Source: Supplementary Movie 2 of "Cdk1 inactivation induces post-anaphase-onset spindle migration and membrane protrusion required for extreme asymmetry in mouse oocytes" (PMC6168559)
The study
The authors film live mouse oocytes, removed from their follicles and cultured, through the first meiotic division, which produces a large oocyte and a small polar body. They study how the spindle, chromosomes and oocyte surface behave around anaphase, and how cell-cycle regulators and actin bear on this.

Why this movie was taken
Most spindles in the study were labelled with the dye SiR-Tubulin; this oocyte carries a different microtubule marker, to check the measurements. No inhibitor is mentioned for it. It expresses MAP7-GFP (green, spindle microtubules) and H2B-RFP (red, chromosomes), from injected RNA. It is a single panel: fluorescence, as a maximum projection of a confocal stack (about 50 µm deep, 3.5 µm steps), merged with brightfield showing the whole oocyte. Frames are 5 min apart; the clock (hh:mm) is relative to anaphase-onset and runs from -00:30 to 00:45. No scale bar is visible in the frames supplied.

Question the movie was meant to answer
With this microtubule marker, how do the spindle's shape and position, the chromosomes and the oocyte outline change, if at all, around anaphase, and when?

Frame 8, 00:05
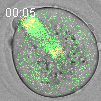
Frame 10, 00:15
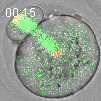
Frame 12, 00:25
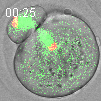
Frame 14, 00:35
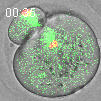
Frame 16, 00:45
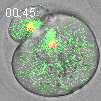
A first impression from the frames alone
Polar-body half-spindle may precess around its anchored tip. Seen: the chromosome set lies far from the neck at 00:25, looks end-on and overlaps MAP7-GFP at 00:30, reappears as a bar elsewhere on the polar-body cortex at 00:35, crosses toward the opposite side by 00:40, and looks short and overlapped again at 00:45. The MAP7-GFP tip stays near the neck throughout. The polar-body outline keeps nearly the same long axis, which argues against the whole polar body simply tumbling. Inference: two foreshortened views with large in-plane swings between them fit a cone-like rotation about a midbody-like pivot better than a flat back-and-forth swing. Driven by polar-body cortical flow or by torque from a twisted midbody, such motion would be unusual. Five frames cannot establish a rotation or its period.

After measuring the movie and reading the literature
Chromosomes swing about a hinge in polar body
In one filmed mouse egg, the half-spindle left in the first polar body swings widely about a hinge at the neck and reverses direction while the polar body itself hardly turns, but five still frames do not show that it circles, and the cause is untested.

What cannot be shown comes first. Precession would need 3D tracks at short intervals; I had projections every 5 min. Its cause would need a cortex marker or an inhibitor; neither exists here. The one test of handed circling I could run came out against it.

When the mouse oocyte divides, the spindle is pinched and one half stays in the polar body. In this oocyte (1 of 1) the chromosomes of that half are found at 173, 159, 133, 205 and 195 degrees about a hinge near the neck in successive frames, with projected distance falling to 12.5 px, recovering to 19.5, then falling to 7.4. The step between frames 14 and 15 is 62-86 degrees and reverses the earlier direction for all nine hinge positions tried; the direction of the last step depends on the hinge. Overlap with MAP7 peaks in the two short frames. Text hides some chromosome pixels, but shifts the angle by only 1-2 degrees. The polar body does not turn with it in-plane: the best match is 0 degrees in 4 of 4 frame pairs, and the same measurement recovered imposed turns in 12 of 12 controls. Roll about its long axis is untested.

Of five other movies, a hinged swing is clear in three: Movie 7, +2 to -56 degrees over about 35 min; Movie 13, about 127 degrees in 25 min, though it begins before closure and its treatment label is doubtful; Movie 8, slow. All three go one way. Movie 3 turns little; Movie 1 is too sparse. Reversal is seen in 0 of 4 testable movies, so it rests on one oocyte.

Constant-handed circling fits 2 of 16 sign choices, poorly; an earlier run with other hinge assumptions fitted better. Flat swings are disfavoured, not excluded. Frame 16 could be collapse. My reading, an inference at about 70%, is an irregular swing of a half-spindle tethered at the midzone. Handed precession gets 5%.

The source paper does not discuss this in what I read. Supplementary Fig. 2c stops at 00:25; stills in Figs 3 and 8 show bent half-spindles without comment; spindles that changed plane were left out of measurements. The nearest opened paper, PMC10654508, describes the meiotic midbody but no swing in passages read. What remains is a real, modest observation and a caution for measuring late spindles in projections.

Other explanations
(1) One-handed cone-like precession, 5%. Only 2 of 16 sign choices give constant handedness, with scatter of cone angle 17.0 degrees (length 22.5 px) or 10.7 degrees (25 px) and steps of about 57-166 degrees per frame; tighter cones (3.8-5.1 degrees) change direction. An earlier run with a moving tip and shorter assumed length gave a better one-handed fit (6.9 degrees), so the result depends on hinge and length. In other movies 0 of 4 circle. (2) Flat back-and-forth swing, 10%. Great-circle fits leave 9-18 degrees rms; with errors in hinge and length this disfavours but does not exclude it. (3) Roll of the whole PB about its long axis plus in-plane swing, 10%: in-plane turning was tested and not found; roll cannot be tested. (4) Shortening or collapse rather than tilt, 5% as full account: possible for frame 16, the last frame, as the oocyte half also shortens to 11.9 px; frame 13 recovers, which argues against it there.

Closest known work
Nearest opened: PMC10654508 (passages): the mouse oocyte meiosis I midbody, live in telophase, with microtubules in a ball-and-socket form. Same stage and hinge site; no swing found in the passages read. Left as new: the PB half-spindle's swing about that site, and in one oocyte its reversal. PMC8448345 and PMC3179692 (opened, passages): whole anaphase spindle rotates in meiosis II by cortical and furrow forces; differs in being before PB closure and of the whole spindle. PMC6959978 (opened, passages): telophase reorientation in mouse epidermis; differs in that daughter cells move. PMC3690527 (opened; no match for rotation, telophase or tilt). PMC7760350 (not opened, abstract opening only): ascidian PB midbody remnant.

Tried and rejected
Segmentation setting, text overlay and in-plane turning of the PB as causes: tested, do not explain the swing. Correction to my first version: text does hide pixels in frames 13 and 14; the effect is 1-2 degrees. MAP7-GFP as a necessary cause: swings also occur in SiR-Tubulin movies, but whether MAP7-GFP makes this oocyte's reversal is untested (n = 1). Consecutive frames 12-16 all differ, mean absolute 10-13 grey levels; other frames not tested for duplication. Movie 13: 127 degrees over 25 min starts before the neck has closed, and its hinge was set by eye; its file is labelled DMSO, yet anaphase starts at about 06:15, against the description of more than 1 h, and Fig. 3b shows later times, so its treatment is uncertain. Movie 7 and 8 clocks also differ from Fig. 2a,b. Movie 3: 16 degrees is the turn of the chromosome-to-chromosome line, a different measure from the hinge angle. Movie 8: PB set moves from (89.2,47.7) to (85.7,59.4) over 70 min; the swing direction is judged by eye. Eight literature searches of titles and abstracts found no PB half-spindle swing; that is a weak negative.

